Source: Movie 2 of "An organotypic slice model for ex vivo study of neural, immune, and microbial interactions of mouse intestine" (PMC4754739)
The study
The authors cut 250 µm slices of adult mouse intestine on a vibrating microtome, keep them alive in culture under a thin collagen layer, and examine their structure, cell types and motility, including with and without antibiotics in the medium.

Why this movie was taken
It belongs to the test of whether native gut bacteria affect motility. The printed label says this slice was treated with penicillin-streptomycin. In that experiment, ileum slices were filmed at 24 h ex vivo with or without the antibiotics; the exact dose, gut region and age of this slice are not stated. Single greyscale panel, one slice, on an inverted microscope (×4 or ×10 objective). The imaging mode and mouse strain are not stated for this movie (many slices came from Thy-1 YFP mice). The methods give 500 ms between images; the printed clock runs from 00:00 to 00:15, consistent with 15 s. No scale bar.

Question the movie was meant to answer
Does the wall of an antibiotic-treated slice move over these seconds and, if so, where, how much and how often?

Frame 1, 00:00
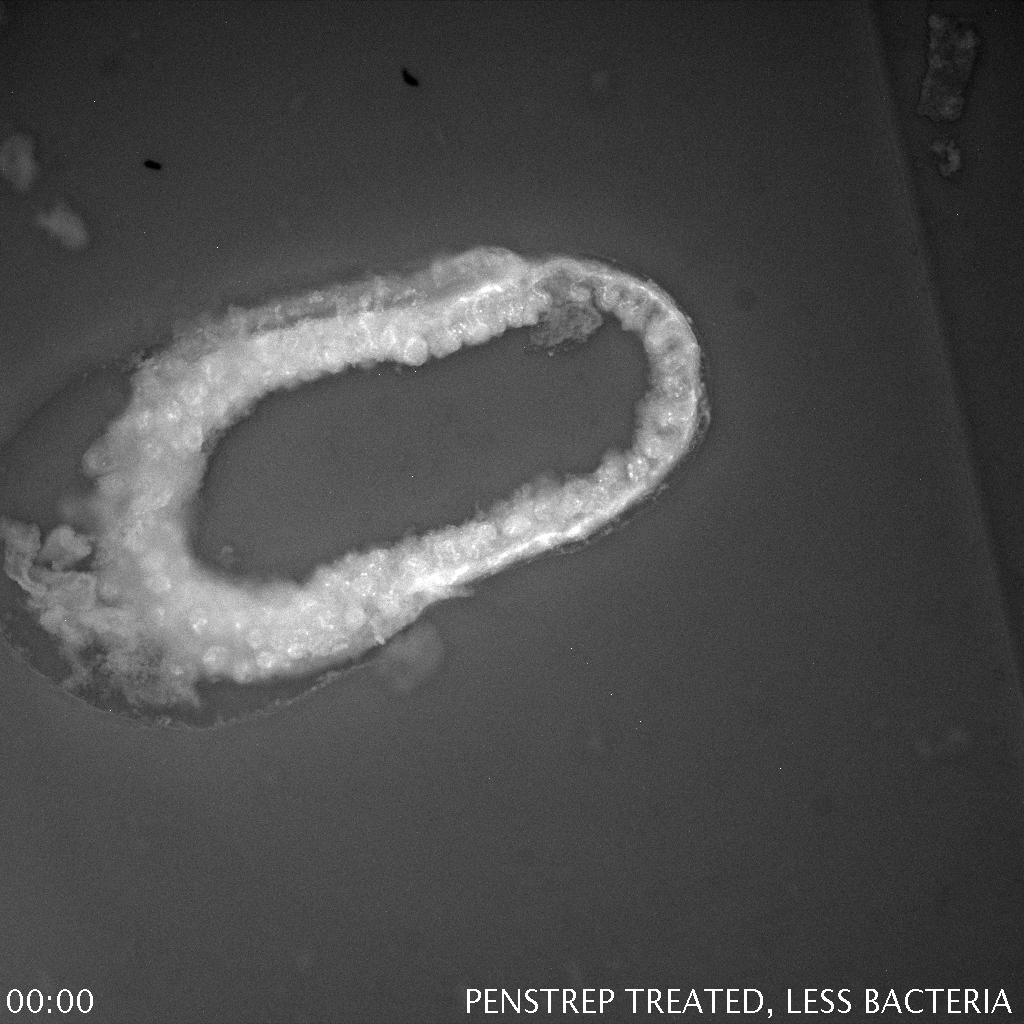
This slice is a living ring of gut wall, with mucosa facing an open lumen and muscle outside. Circular muscle should run around the ring, so its contraction would pull the wall inward, while longitudinal fibres are cut to 250 µm stubs. In intact intestine, interstitial cells of Cajal pace this muscle with slow waves, and myenteric neurons between the two layers decide which waves become strong contractions. In mouse ileum, about 42 waves per minute have been recorded (PMC3486862), one every one and a half seconds, so 15 s could hold several cycles. Microbial products are known to tune these neurons and muscle, partly through resident immune cells; penicillin-streptomycin tests whether movement persists with fewer bacteria, which cannot be seen at this scale.

At the start the lumen is wide open, with no constriction closing it, but one frame cannot separate relaxed muscle from held tone. The mucosa keeps rounded, crypt-like units but only low bumps toward the lumen, so villi, if this is ileum, are probably blunted or shed. A thin bright rim, probably muscularis, hugs the mucosa around the narrow end. At the broad end, the mucosa is thick and ragged, with no such rim. The fine smooth arc standing clear of it is probably the edge of the embedding gel, from which the tissue has pulled away. If so, the broad end is free to move, while the narrow end fits snugly.

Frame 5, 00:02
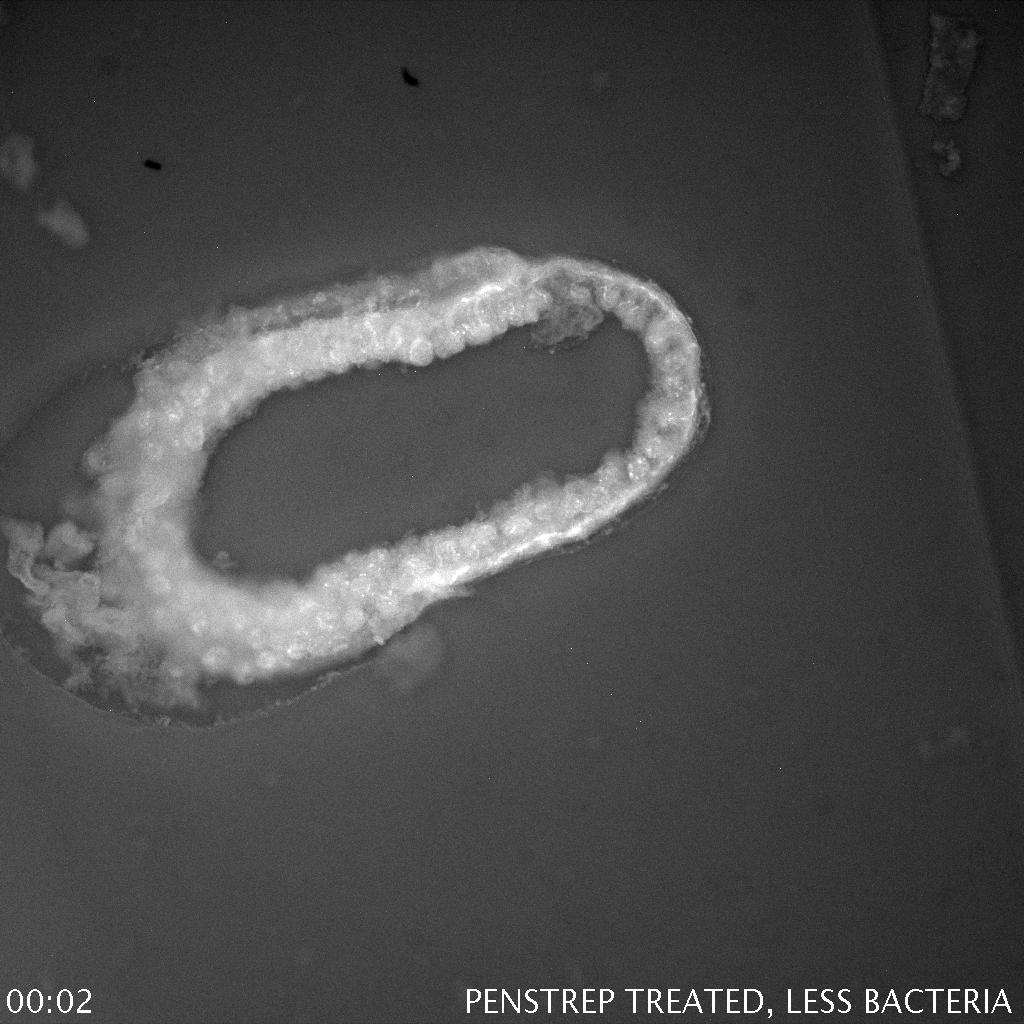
Part of the wall is contracting, weakly and locally. On the long side backed by loose outer tissue, the mucosa slides along the ring toward the narrow end, carrying its prominent rounded bump by just under 2% of the lumen's length. The pull peaks at about 00:01, holds for half a second, and has already lost roughly 40% of its size by 00:02. The loose tissue outside the broad end is tugged slightly the same way, while the opposite long wall and the narrow end hold nearly still, so this is not drift of the whole slice.

A slide along the wall fits circular fibres shortening in one segment and dragging the neighbouring wall with them. The lumen's area falls by only about 2%, probably because a short arc is active and the poorly anchored broad end follows the pull instead of resisting it. The onset and quick easing suit a phasic contraction, possibly slow-wave driven, but one movement cannot establish rhythm or separate pacemaker from neural drive.

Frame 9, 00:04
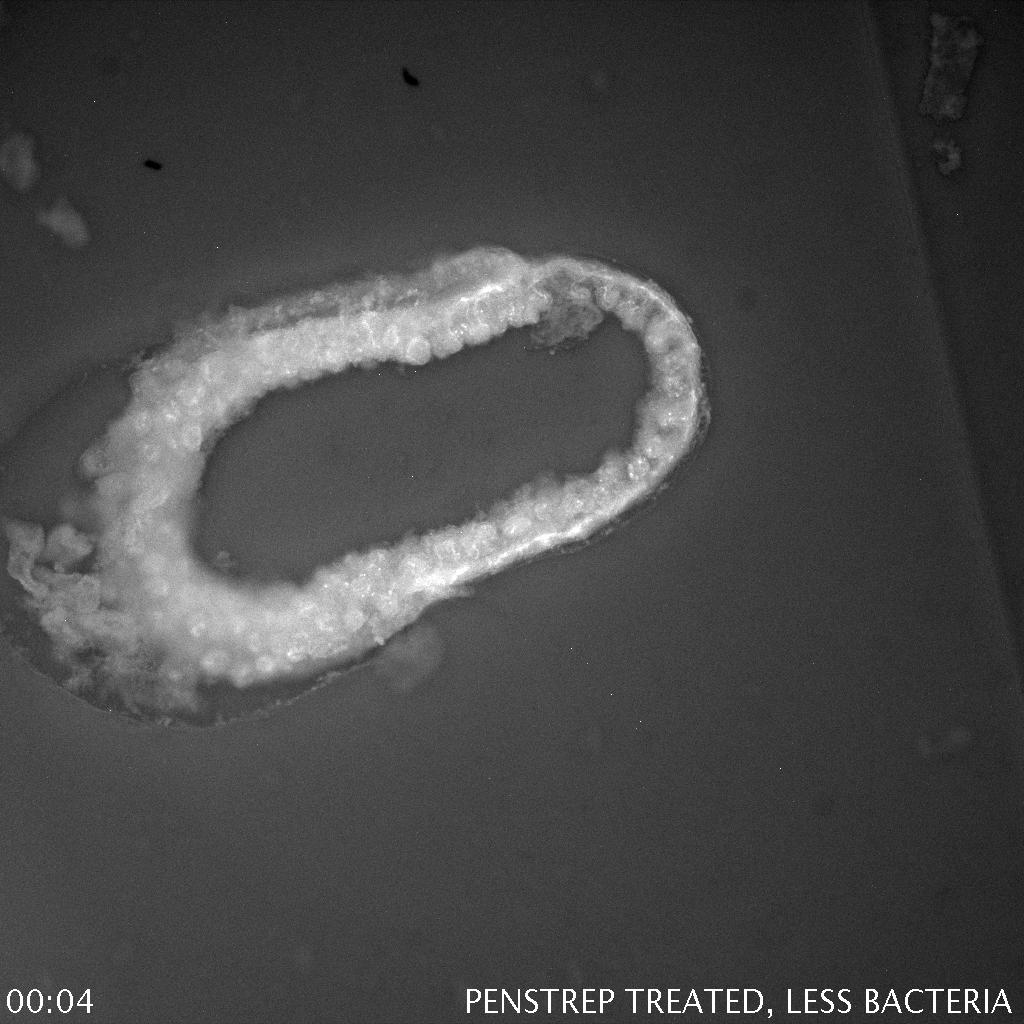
The active stretch of wall finishes relaxing. The mucosa on the long side backed by loose tissue slides back toward the broad end, its rounded bump moving by a further 0.5% of the lumen's length. Nearly all of this return is over by 00:03, and the lumen regains its starting area. The shoulder of the broad end swings back past its starting place and begins to spread slightly outward, while the narrow end and opposite wall stay nearly still.

Pull and return each take about a second or a little more, as expected of a brief phasic contraction. Circular muscle probably clears its calcium and dephosphorylates myosin, letting stretched connective tissue and mucosa recoil. Inhibitory nitrergic neurons could assist, and a pull from the broad-end muscle could look similar, though no obvious shortening appears there.

No second pull of that size follows. Where the long wall meets the narrow end, the mucosa makes only a trace of an advance around 00:03, about 0.1% of the lumen's length, too little by itself to call a contraction. If slow waves continue here, most are producing almost no force.

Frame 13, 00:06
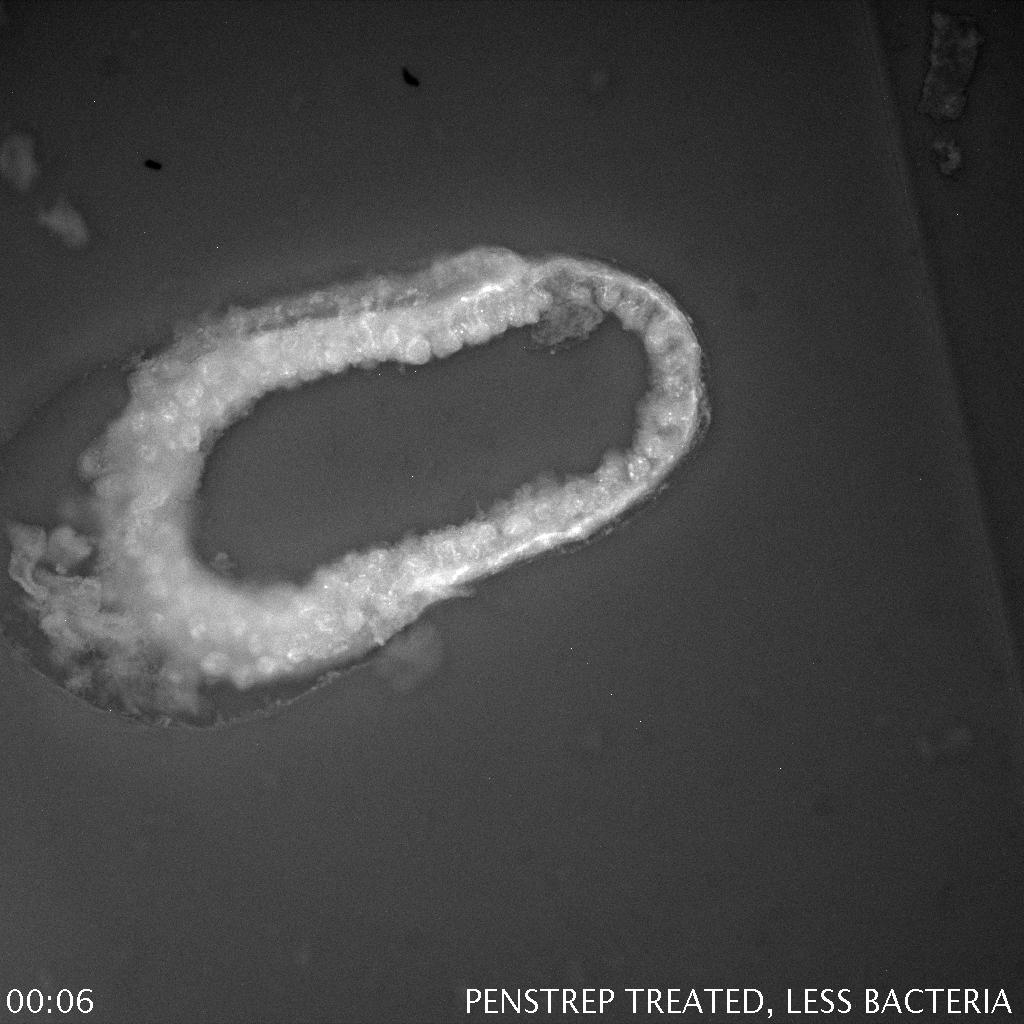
The wall produces no second large contraction, but it is not wholly still. Where the long wall meets the narrow end, the mucosa and the clump beside it advance toward the narrow end by about 0.2% of the lumen's length, peaking between 00:05 and 00:06, and then start back. The firmly seated narrow end right next to them does not move, so the shift belongs to this stretch of wall. The rounded mucosal bump ends where it was at 00:04 and the lumen keeps its shape. Meanwhile the broad end creeps outward by roughly 0.4% of the lumen's length.

The small advance could be a weak twitch. In intact intestine, slow waves can continue electrically while depolarization stays too small to open many L-type calcium channels, especially without excitatory neural drive or with nitrergic inhibition; force would then be slight. Pacing disrupted by cutting and culture, or force too weak to move the mucosa, could also explain why nothing matches the first pull. The outward creep is more probably passive, since shortening of the circular muscle would draw the ring inward. None of this can be blamed on antibiotics.

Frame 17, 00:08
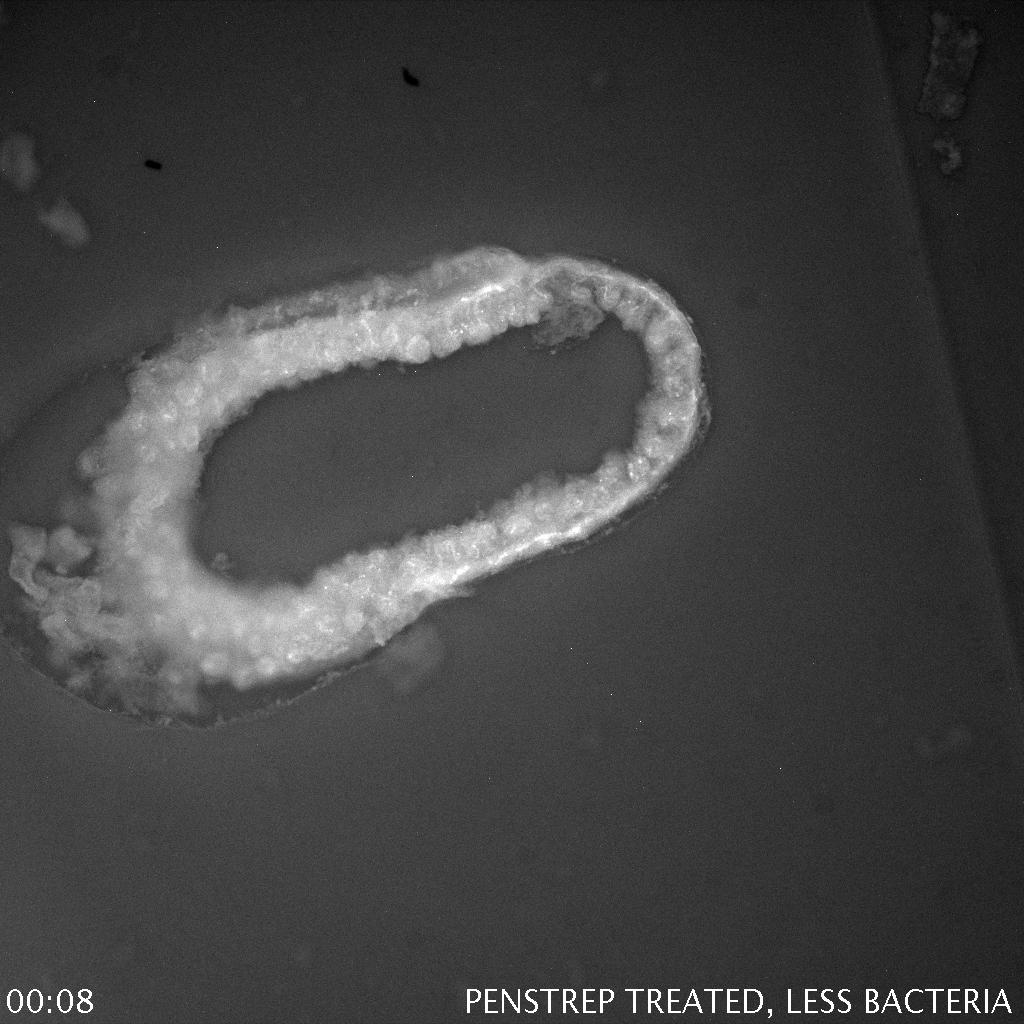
The long wall makes another very small back-and-forth movement. Just after 00:06 the mucosa near the narrow end retreats, and the rounded bump goes with it; by 00:08 the mucosa at the junction has advanced again into the lumen and toward the narrow end. The swing is about 0.3% of the lumen's length there and less at the bump. The narrow end and opposite wall hold still and the lumen does not narrow, so this is local and weak. The broad end settles a little further at first and then almost pauses.

The new advance comes roughly two and a half seconds after the last one, the order of interval that slow waves would give, though slower than the usual rate in mouse ileum. Two such swings cannot establish a rhythm. They do weaken the idea that the muscle fell silent after the first pull: slow-wave cycling may continue with too little calcium entry for a visible constriction. What is missing is a repeat of the large pull, which may have needed added neural excitation, a chance synchrony among muscle cells, or a disturbance.

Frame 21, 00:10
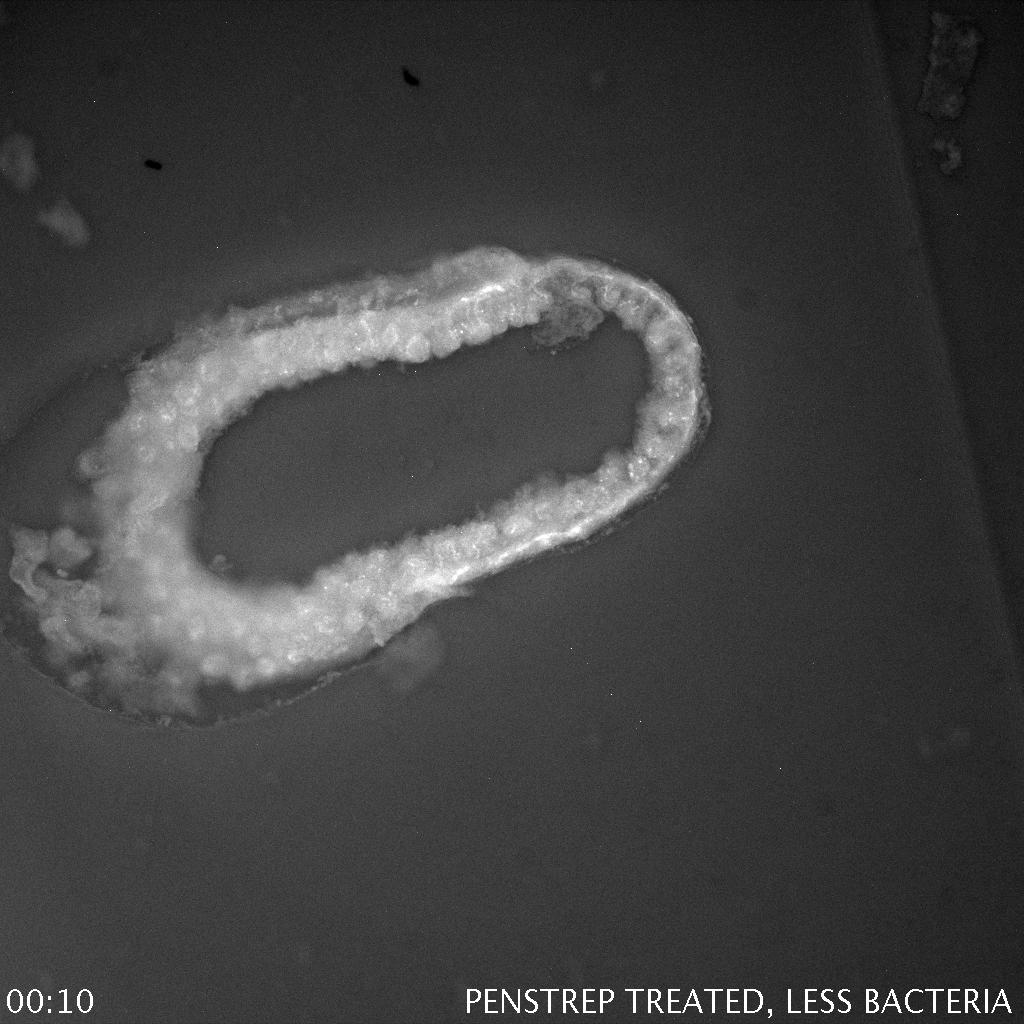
The broad end creeps outward again after its pause, and the wall produces no constriction. Its loose tissue slides away from the lumen by about 0.5% of the lumen's length and continues to lose sharpness, which suggests that it is tilting or sinking out of focus. The crypt-like units along the shoulder show no lasting gain in clarity. The movement goes one way without returning, so passive settling of poorly anchored tissue fits better than a twitch, although relaxation of held tone could look the same.

Where the long wall meets the narrow end, the mucosa dips back around 00:09 and is advancing again by 00:10. This swing is the faintest so far, near 0.1% of the lumen's length, while the narrow end and opposite wall stay still. It continues the series of small advances at intervals of roughly two to two and a half seconds. A repeated interval at one place favours weak slow-wave-paced activity over random twitches, but the swings are unequal and too small to be sure of.

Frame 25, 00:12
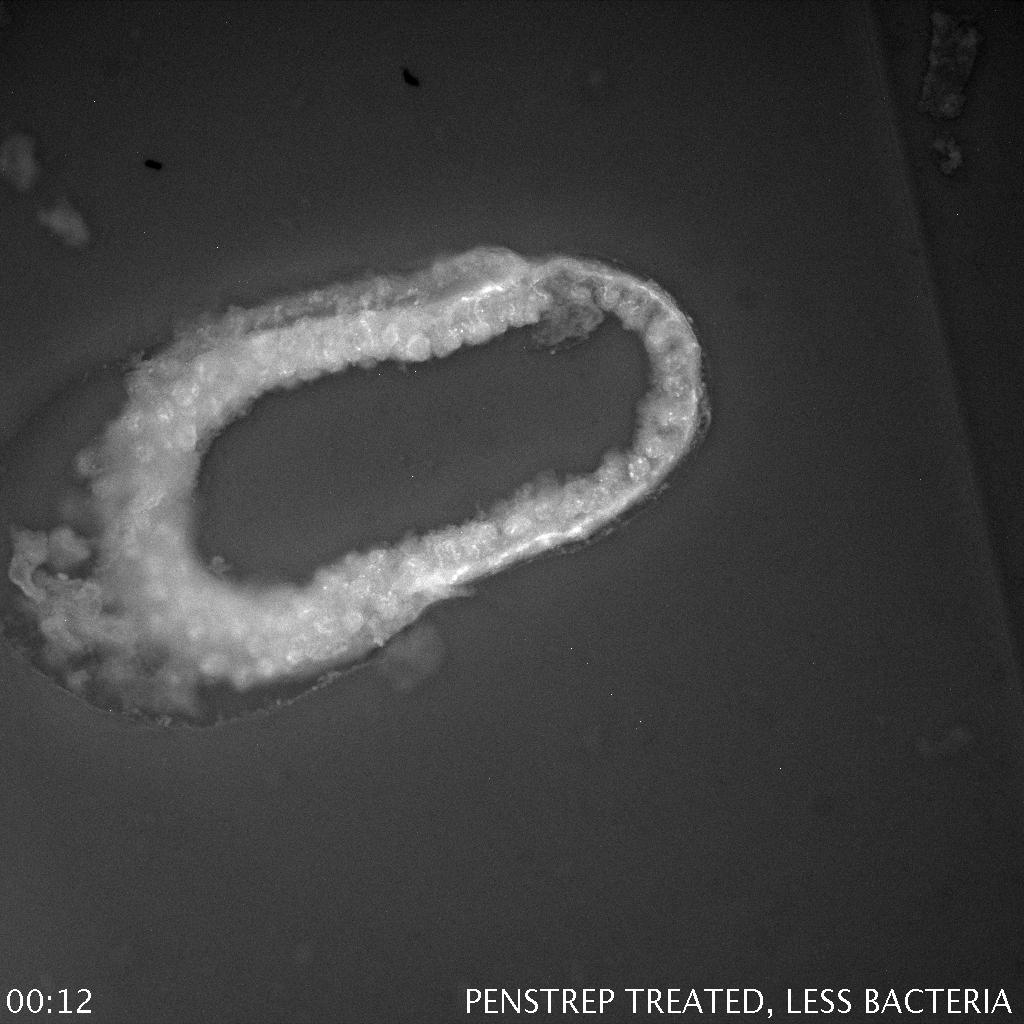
The junction between long wall and narrow end twitches weakly again. Its mucosa reaches the far point of an advance just after 00:10, retreats by about 0.3% of the lumen's length between 00:11 and 00:12, and is moving forward once more by 00:12. The narrow end and opposite wall hold still, and the lumen does not constrict. At the same time the shoulder of the broad end slips outward by a further 0.4% of the lumen's length, while the lower part of the broad end is drawn very slightly back toward the lumen, interrupting its creep.

The advances here keep returning at about two and a half seconds. Circular muscle in this short segment is therefore probably still paced, perhaps by a surviving patch of interstitial cells of Cajal, but develops little force or pulls against firmly held tissue. The broad-end shift has no clear return and may be settling, though the brief inward tug could be weak muscle.

This leaves one strong contraction and a series of barely measurable ones in about twelve seconds. Without an untreated slice for comparison, the weakness cannot be attributed to bacterial loss.

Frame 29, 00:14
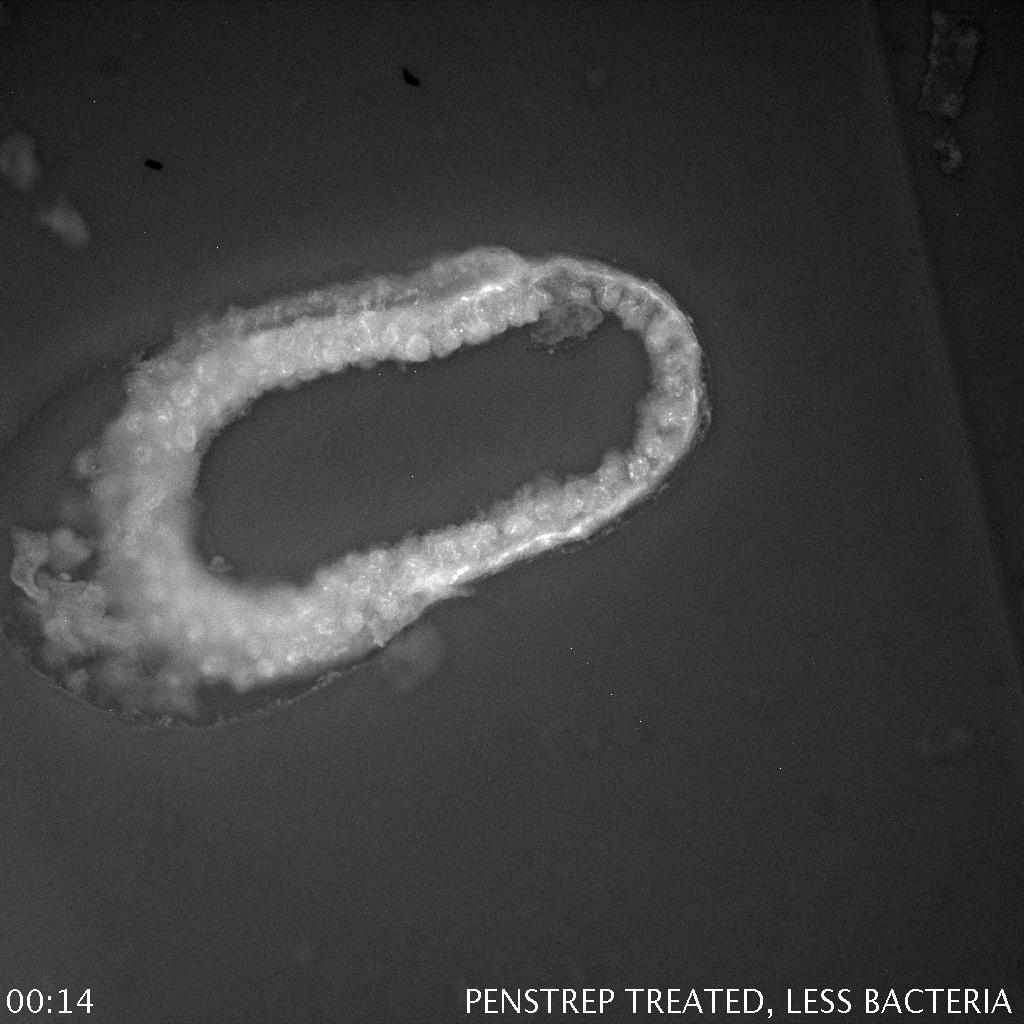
The muscle near the narrow end completes one more weak cycle, with no contraction able to carry the mucosa as the first did. At the junction, the mucosa advances into the lumen until about 00:13 and falls back by 00:14, a swing of about 0.3% of the lumen's length that the rounded bump follows to a smaller extent. The narrow end and opposite wall stay still and the lumen keeps its shape. At the broad end, the brief inward tug lets go: its lower wall and loose tissue slide outward again by up to about 0.5% of the lumen's length, and the folded tissue beside them shifts with them. That release could be passive settling, though relaxation of weak muscle cannot be excluded.

Over about 14 s, then, this slice shows one clear, reversible pull and a faint, roughly regular twitch in one segment. Contractile machinery survives antibiotic treatment, and some pacing probably does too, but the movement does not spread around the ring. Damaged pacemaker or neural connections, poor mechanical coupling and reduced microbial signalling could each contribute; a single treated slice cannot separate them.

